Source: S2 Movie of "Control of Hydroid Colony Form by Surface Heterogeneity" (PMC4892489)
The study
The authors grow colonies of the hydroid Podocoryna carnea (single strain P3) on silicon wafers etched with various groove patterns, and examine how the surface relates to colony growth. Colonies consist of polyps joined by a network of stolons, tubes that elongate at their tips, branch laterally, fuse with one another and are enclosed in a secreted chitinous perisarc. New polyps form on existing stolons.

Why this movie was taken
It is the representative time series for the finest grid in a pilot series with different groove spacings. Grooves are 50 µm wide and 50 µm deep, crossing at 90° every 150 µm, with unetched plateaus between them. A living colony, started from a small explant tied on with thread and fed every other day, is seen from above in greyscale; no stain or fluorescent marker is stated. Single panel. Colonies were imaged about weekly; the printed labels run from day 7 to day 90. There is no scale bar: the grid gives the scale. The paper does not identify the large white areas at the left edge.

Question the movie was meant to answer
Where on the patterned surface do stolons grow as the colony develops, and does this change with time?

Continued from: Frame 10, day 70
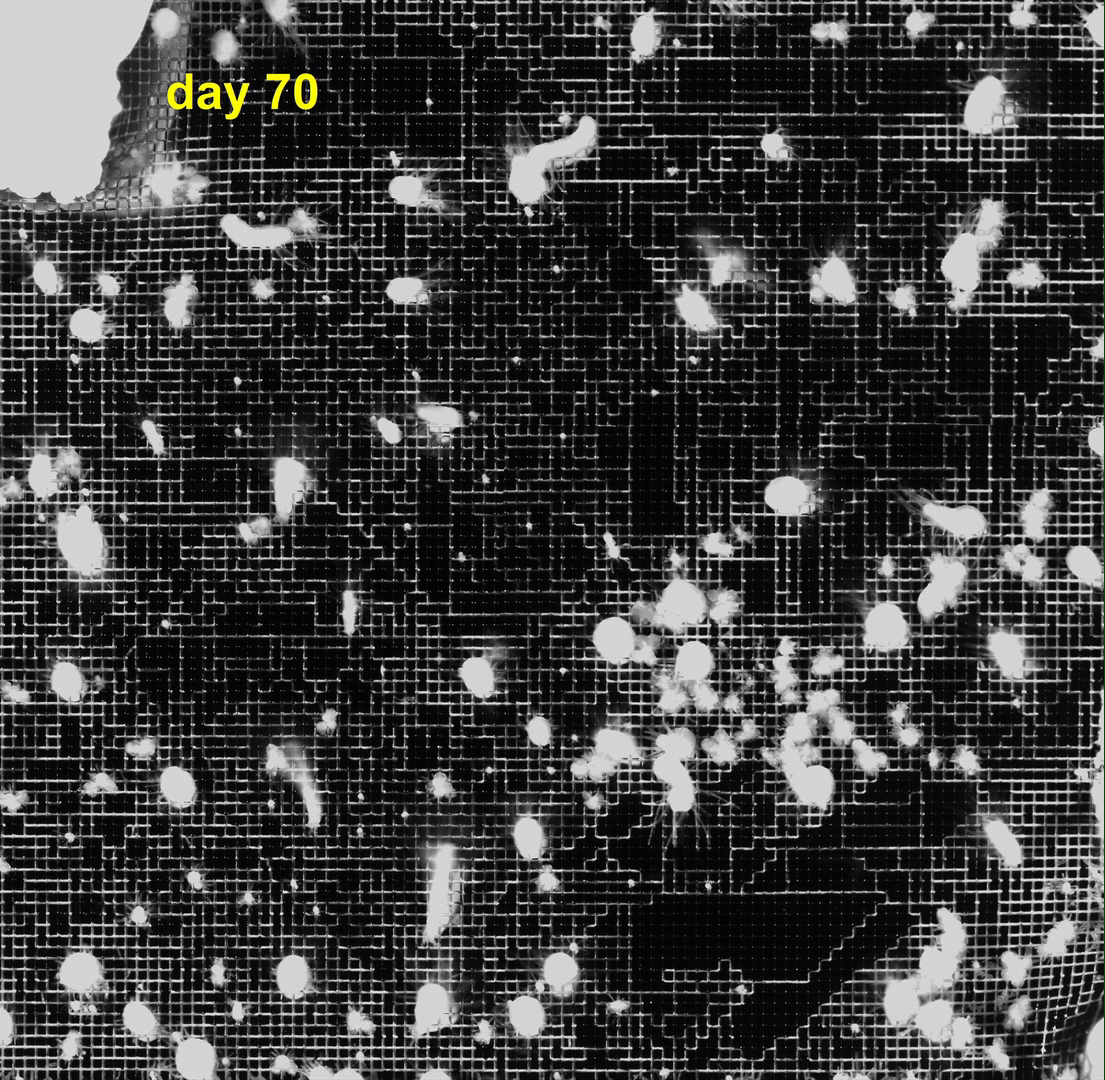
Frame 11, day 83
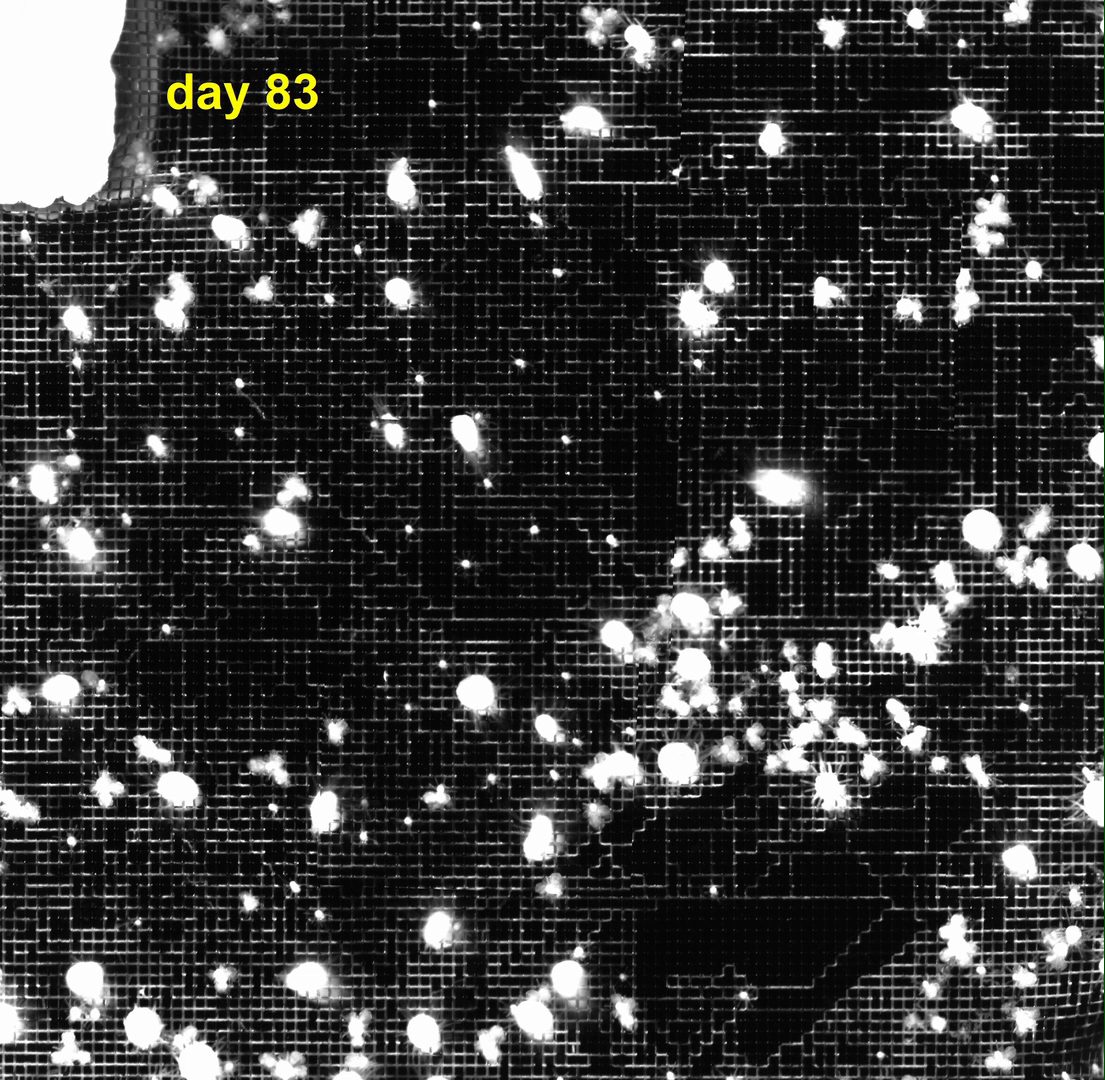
The colony is holding its stolon framework steady while its polyps follow different fates. Small outlying polyps are more clearly lobed: many carry two to four rounded lobes around a tentacled centre, at sites that held one small body at day 63. Lobes that persist over thirteen days fit growing medusa buds on reproductive polyps better than a passing contraction, though no medusa is resolved.

Most tiny bodies from day 70, including those near and inside the bare pocket, keep their sites and remain tiny. Fixed positions argue against loose debris, and several show fine radiating processes, probably tentacles, so they look like small polyps growing slowly.

Some feeding polyps are being lost. At least two large ones, beside the older cluster and near the white area, are reduced to faint patches where a full-sized body stood, which points to regression. Elsewhere long or merged polyps are now compact, and the lower cluster has given way to smaller, separate bodies; contraction could explain much of that, and harsher contrast may exaggerate it.

The pocket's borders are unchanged, and stolons show no clear spread onto plateaus, so groove guidance persists.

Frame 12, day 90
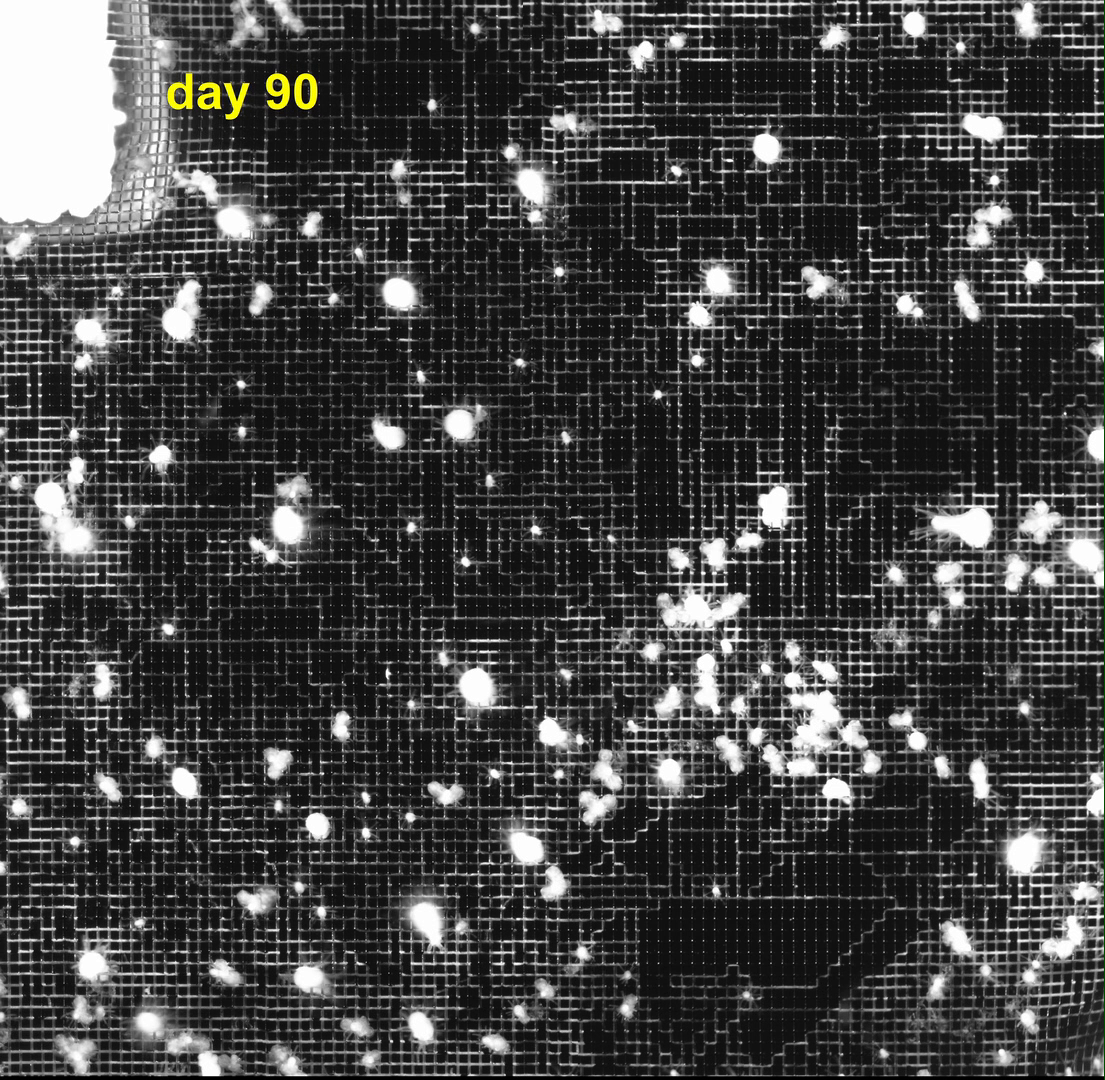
The colony keeps its stolon network but continually reshapes and replaces its polyps. Several tiny bodies in the outlying mesh, and one in the bare pocket, hold their day-83 positions and show short radiating processes more clearly, supporting very small, slow-growing polyps. Lobed polyps remain widespread, with rounded lobes better resolved in the gentler contrast and still best read as medusa buds. One or two have lost their lobes, perhaps by contraction or medusa release, which is not seen.

Many large bodies have shrunk. Beside the older cluster, one large merged mass has gone, leaving a faint grainy patch, and similar patches mark other former polyp sites. Polyps are fixed to their stolons and cannot move away, so regression is the likeliest explanation. A neighbouring round polyp is now long, with extended tentacles, showing how strongly posture alters apparent size.

The pocket's borders are unchanged, so few tips are active there. At day 90, stolons still overwhelmingly follow grooves: about two-thirds of groove segments in the outlying half are occupied, without visible spread onto plateaus. Relief this fine has therefore guided the colony throughout, although stolons hidden beneath polyps cannot be judged.

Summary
The colony is one animal: polyps feed and, in hydroids generally, pump food through a shared network of stolons that elongate at tips, branch and fuse. At day 7 it was exploring, with sparse stolons, straight or staircase, entering from the side opposite the white band. To day 21 outer tips barely advanced while grooves around polyps filled; by day 28 runners had shot into bare grid. By day 35 some had reached the far edge, and by day 42 branching loops filled in behind them; fusion is inferred from those loops.

Polyps appeared on this new ground from day 35 and widely by day 49, and between days 55 and 63 many enlarged and extended tentacles. Infilling slowed and levelled off near day 63–70. From day 70 many small polyps became lobed, probably reproductive polyps with medusa buds. Some large feeding polyps were lost by day 83 and more by day 90, leaving faint patches, probably by regression. Tiny polyps seen at day 70 kept their sites. One bare pocket below the older cluster shrank between days 42 and 55, then survived to day 90.

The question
Stolons grow overwhelmingly along grooves, and this preference does not visibly change from day 7 to day 90. What changes is occupancy: in the outlying half, roughly a fifth of groove segments at day 35, two-fifths at day 42, half at day 49, and about two-thirds from day 63 onward, with denser square mesh around older polyps and plateaus apparently uncovered. A few slanted segments, the first at day 28 and most by day 35, are probably brief escapes; they persist without spreading. In the same study's movie of a coarser grid (crossings every 700 µm), stolons near polyps cross plateaus from day 35 and later mesh over them, so such escape would be recognisable here.

The movie answers clearly that the lattice guides stolons over time, but only partly whether every stolon lies inside a groove. Depth is not visible, grooves are finely resolved at best, and polyps and the white area hide some paths. It is also one colony without a flat control in this movie.

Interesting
Tips keep a heading across crossings. At day 7 some stolons run straight while others alternate right-angle turns into long diagonals. Tips may retain a net direction while walls limit their choices. The pattern is certain; the mechanism is a guess. Track tips hourly and compare turn sequences with random choice.

A bare pocket persists beside polyps. Mesh advanced into it from the outlying side and below until day 55, but its staircase border toward the lower cluster, partly laid by day 7, remains at day 90. Older stolons there may have lost branching competence or receive little flow. I am confident of the persistence, not the cause. Measure flow, cut border stolons, or graft an active tip inside.

Small polyps take different fates. Several dots stay tiny from day 70 to 90, while neighbours budded by day 55 became lobed by day 70–83. Lobes are probably medusa buds, and nutrient competition may hold the others small. I am moderately sure of both identities. Image polyps from the side, follow them daily, or feed individuals locally.

